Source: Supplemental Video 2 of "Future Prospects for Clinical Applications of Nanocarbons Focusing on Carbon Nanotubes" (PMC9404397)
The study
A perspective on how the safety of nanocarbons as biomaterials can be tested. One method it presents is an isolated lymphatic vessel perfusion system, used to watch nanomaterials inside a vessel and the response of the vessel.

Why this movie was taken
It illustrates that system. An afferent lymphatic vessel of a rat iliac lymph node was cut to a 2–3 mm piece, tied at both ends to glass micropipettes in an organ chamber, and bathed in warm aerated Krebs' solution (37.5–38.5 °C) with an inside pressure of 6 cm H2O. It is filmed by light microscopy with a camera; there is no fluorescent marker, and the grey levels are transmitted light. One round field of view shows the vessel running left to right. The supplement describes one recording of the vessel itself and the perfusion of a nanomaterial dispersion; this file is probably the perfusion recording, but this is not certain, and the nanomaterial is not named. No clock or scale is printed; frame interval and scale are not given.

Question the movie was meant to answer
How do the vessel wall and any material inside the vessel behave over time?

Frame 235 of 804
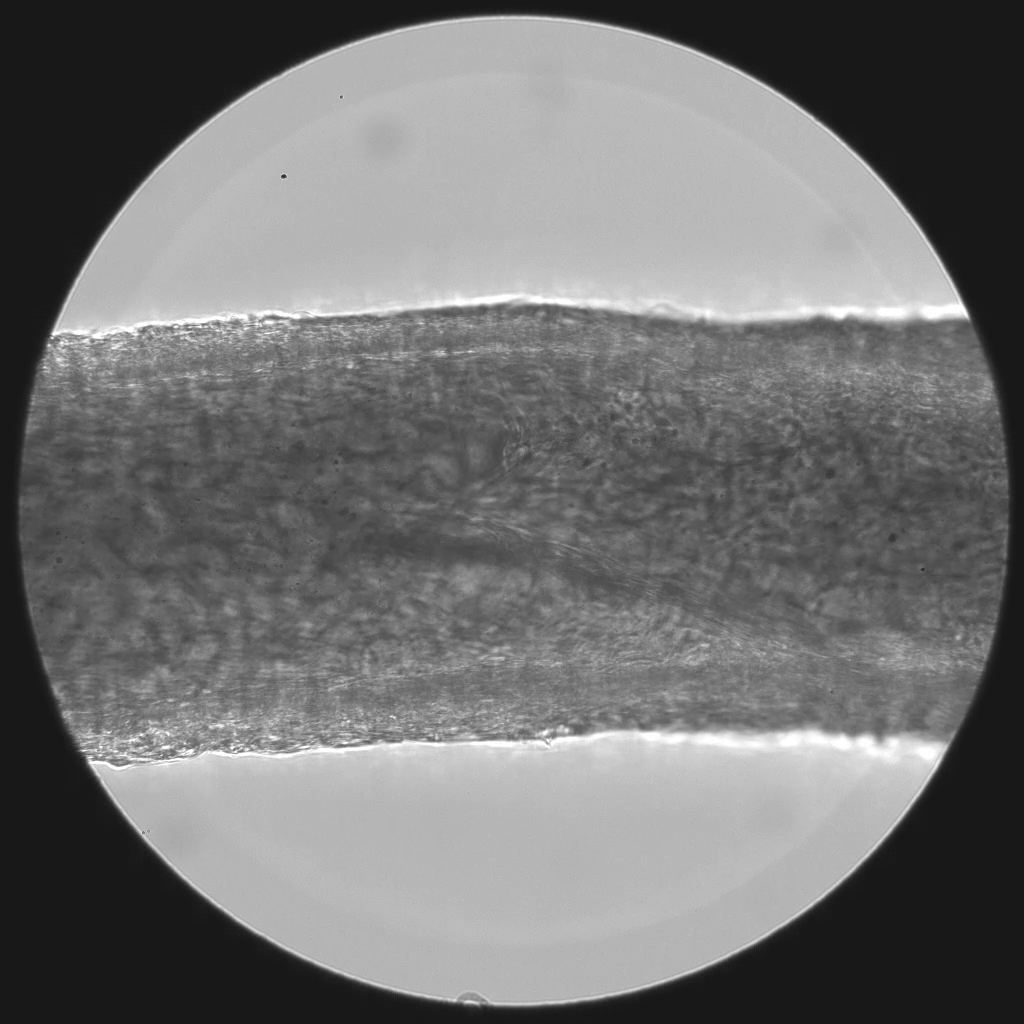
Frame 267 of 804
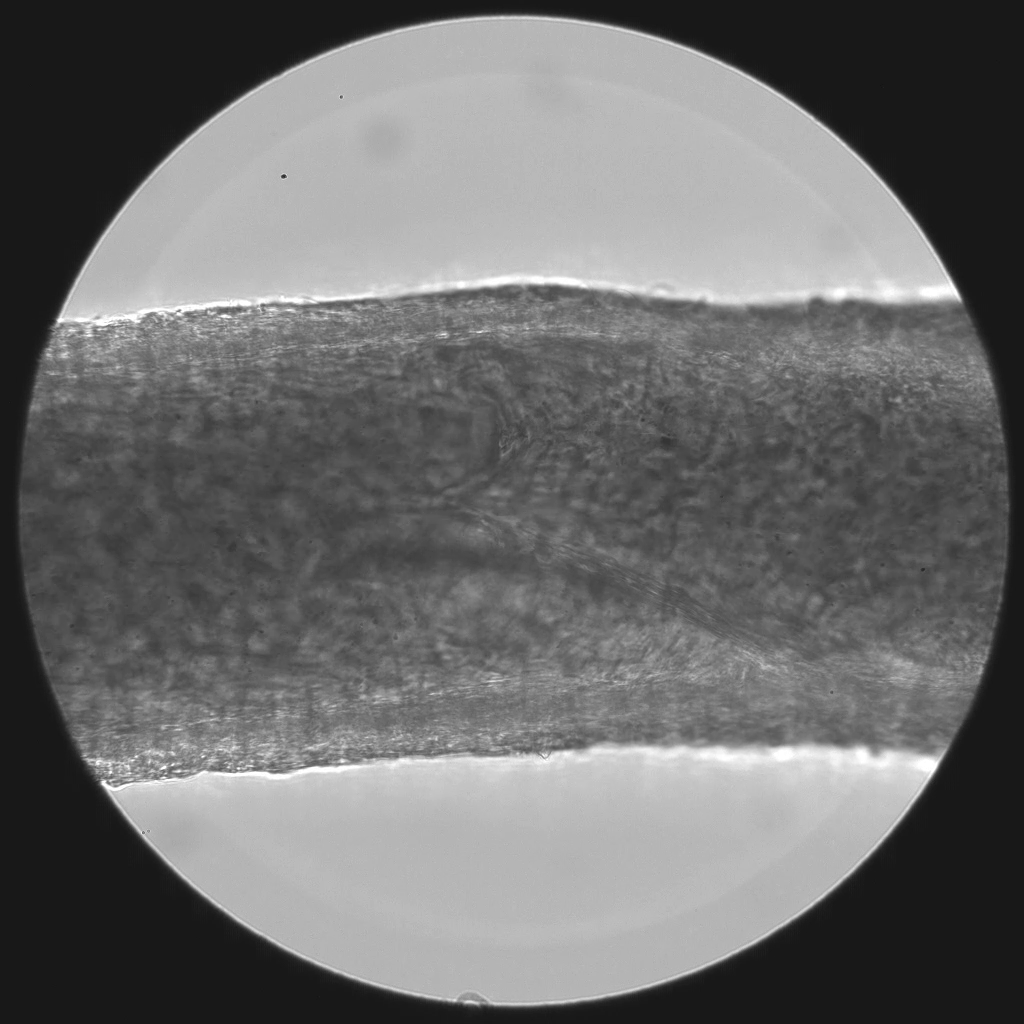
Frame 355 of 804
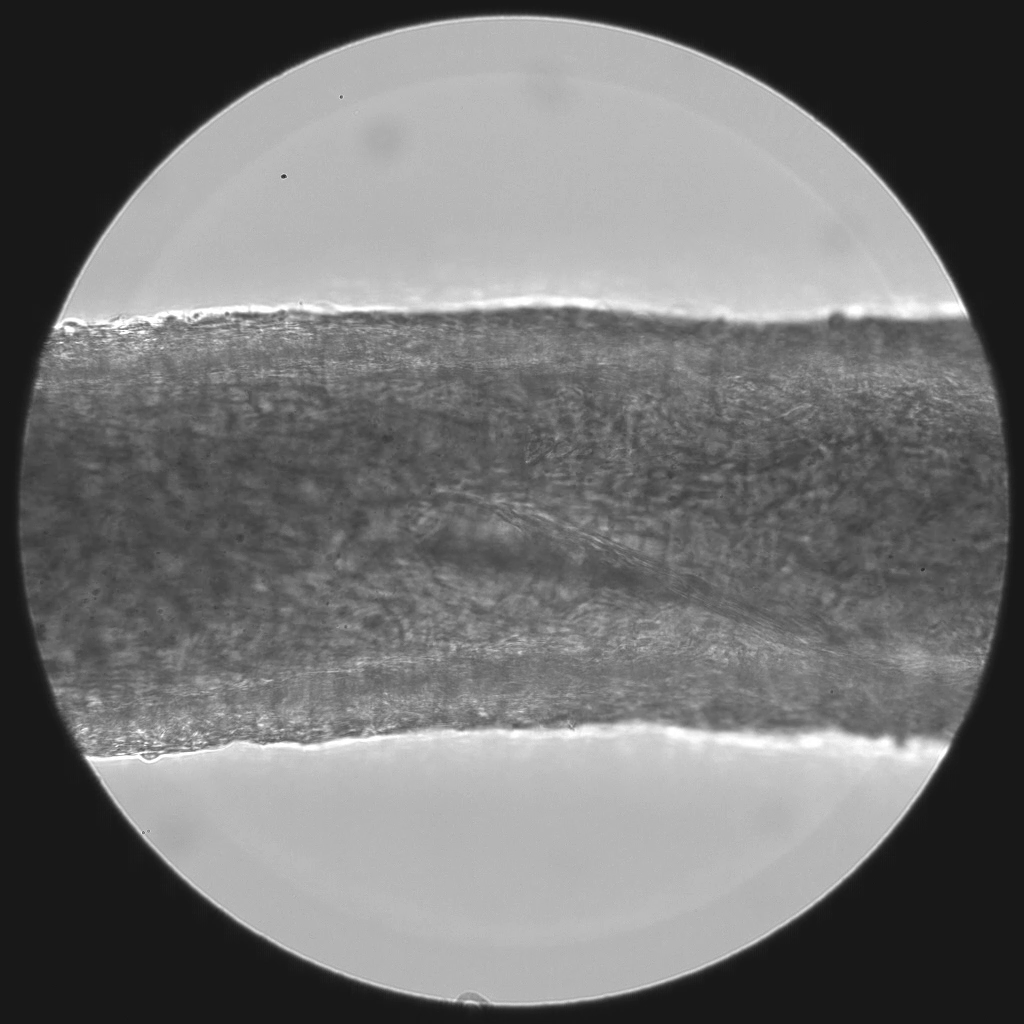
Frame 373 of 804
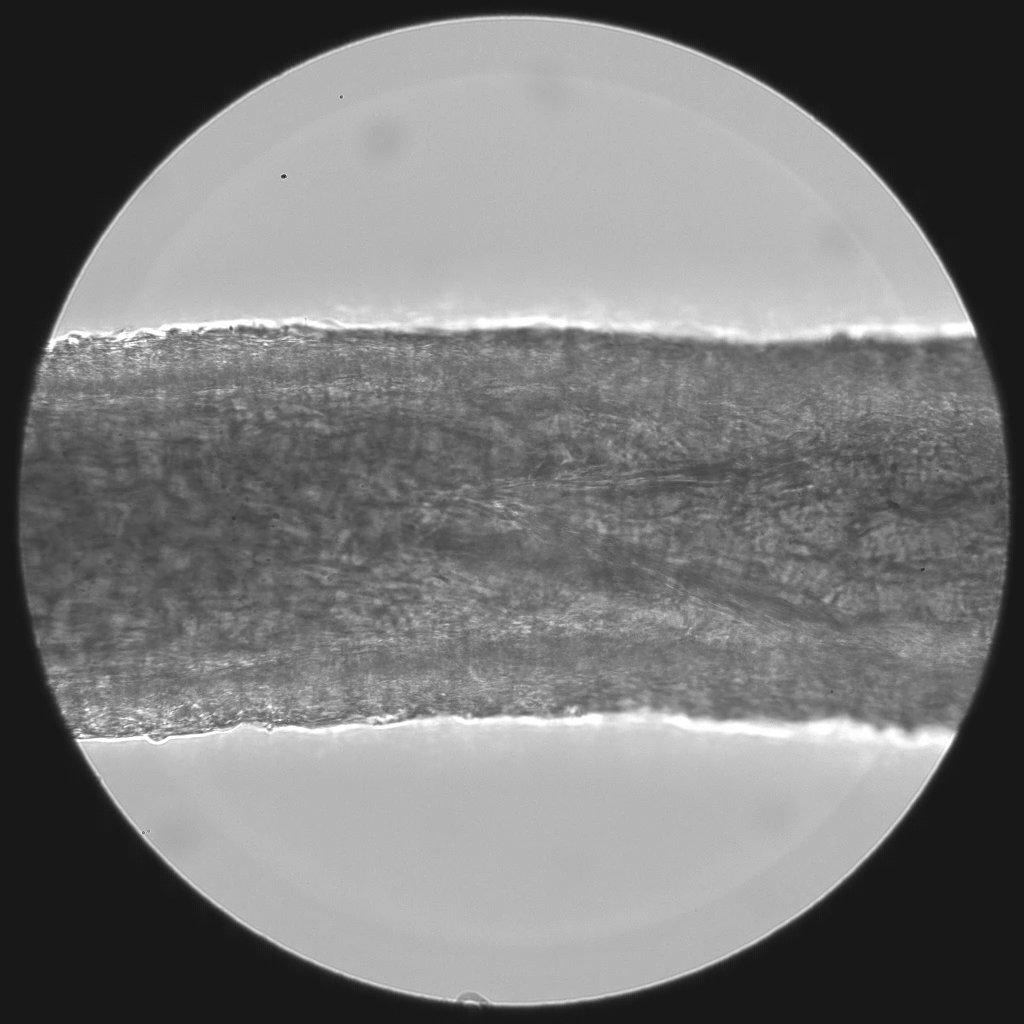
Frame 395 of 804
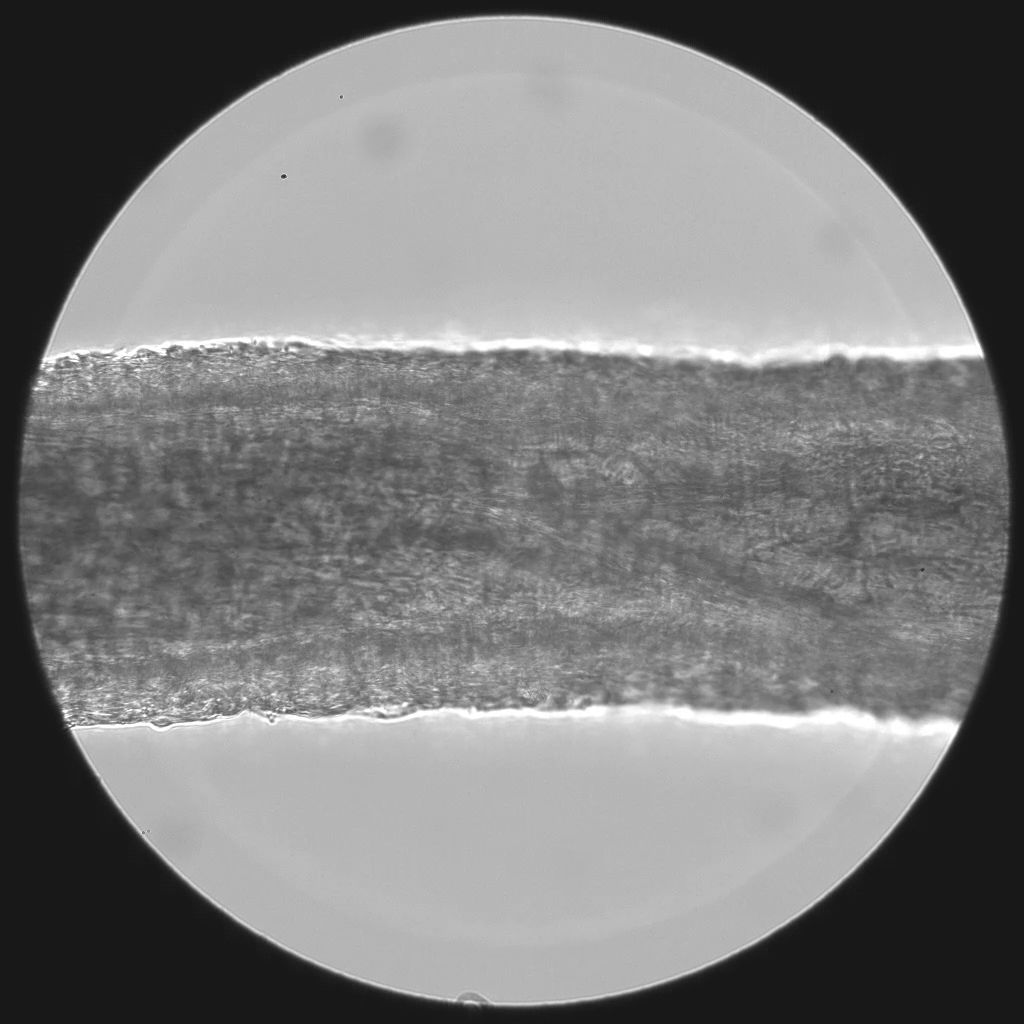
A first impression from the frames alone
The clearest forward transport occurs while this wall rests. Seen in earlier tracking of this movie: specks run toward the apex side at up to about 2% of the vessel's width per frame while the wall is nearly still. This repeats in each fully recorded filled phase. During the squeeze, open-side contents move backward. Established: pumping and passive pressure-driven flow can coexist in collecting lymphatics. Inference: net transport here may owe as much to a pipette pressure difference, or to another segment, as to this segment's squeeze. Judging clearance of nanomaterial from wall beating alone would then mislead.

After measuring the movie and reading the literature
Lymph vessel contents move forward mainly while refilling
In one beating, isolated rat lymph vessel, carbon nanotube specks run toward the outlet mostly while the vessel relaxes and refills and slow or reverse when it squeezes, a pattern already measured in isolated lymph vessels and partly described by the authors.

First, what could not be tested: the cause. Both pipette pressures would be needed, and only one inside pressure is given. Everything below comes from one vessel in one movie; the tracer-free companion cannot test flow.

A collecting lymphatic is a chain of small pumps separated by one-way valves. Here one valve is in view, with the inlet on the right and the outlet on the left, so the V's apex points downstream.

The reader's motion is real. In 3 of 3 filled phases dark specks run toward the outlet at about 7-10 px per file frame, close to 2% of vessel width. Linked tracks are few: in frames 285-335, 8 of 9 on the apex side but 1 of 5 on the open side, where the correlation ridge and kymograph carry the claim. Shuffled points give none in these windows. In 3 of 3 squeezes the open-side movers go mostly backward (11:2, 11:4, 16:5).

'While this wall rests' needs correction. The wall widens until about frame 313, then narrows. Apex-side flow is fastest during re-expansion, 15.5-17.5 px per frame in 3 of 3, and about 10 at peak diameter in 3 of 3. In 2 of 2 complete cycles, filling supplied 66% and 76% of lumen-weighted forward displacement on the apex side, the squeeze 21% and 15%. Planted specks were recovered during the squeeze, so fast in-focus flow there was probably not missed, though my planted contrast was arbitrary.

Such timing does not need a pipette pressure difference. Isolated rat lymphatics show suction as they re-expand even at equal end pressures, and micro-PIV recorded most forward flow in distension against an adverse gradient. But a favourable gradient looks similar, and two of my measurements lean that way: flow persists when the local wall is momentarily still, and flow correlates weakly with local filling rate, with a sign that depends on assumed wall thickness. Unseen segments could also explain this. I put refilling as main cause at 0.5 and pressure difference at 0.35.

The source already says particles cross the valve when the vessel dilates. It also says they move faster on contraction, which my in-focus specks do not show.

The nearest paper opened, PMC8357335, already reports this timing. What is left is only the nanotube case in one vessel and a caution: wall beating alone may misjudge nanotube clearance. Recording, then equalising, both end pressures would decide.

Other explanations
(1) Pipette pressure difference (first reader): FOR, persistent flow at peak diameter (3 of 3) and the non-zero regression intercept; a favourable gradient gives flow when distended and less on contraction; separate reservoirs feed the two ends and Figure 8 marks a flow direction. AGAINST, only one inside pressure (6 cm H2O) is given, and speed varies with filling. As main driver 0.35; not separable here. (2) Out-of-field segments filling or contracting: lag along the field is at most about 6 of 268 file frames and not monotonic, so no clear wave inside the field; outside is unseen. Sole cause 0.1, likely contributor. (3) Wall sliding or artefact: about 0.05; wall axial motion at the edges is at most 1 px per kept frame against about 17-20 for specks; shuffled control empty in these windows. (4) Fast squeeze flow missed: planted specks at up to 20 px/frame are recovered in the squeeze, so unlikely in focus on the apex side; other depths and faster motion are not excluded.

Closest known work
Nearest: PMC8357335 (opened), micro-PIV in isolated contracting lymphatic vessels. Same: most positive flow during distension (one adverse-gradient recording) and reduced or stopped flow on contraction at a favourable gradient, attributed to neighbouring lymphangions. Differs: beads, known pressures, flow rates. PMC5608746 (opened): suction filling in isolated rat mesenteric vessels; the model predicts intermediate-valve flow peaks in contraction and in relaxation. Differs: pressure recordings and model, no nanotubes. PMC12148206 (opened): conduit regime, cites Quick 2009 on contraction inhibiting passive flow; PMC2660222 not available, title only. PMC6650476 (abstract opening only): valves open at rest can allow some backflow. Left as new: only that nanotube specks in a rat iliac afferent vessel show the same timing, in one vessel.

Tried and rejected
Raw residual correlation is dominated by wall texture in the squeeze; replaced by wall-normalised frames. Single ridge fit follows the wall on the open side in the squeeze and in the mid-valve strip, so no open-side cycle total is claimed. Open-side 'fast component' stuck at its 5 px/frame exclusion limit: discarded. Automatic search for turning tracks found none; the turn is read from the kymograph only. Regression to split suction from pressure-driven flow was unstable and partly against suction.

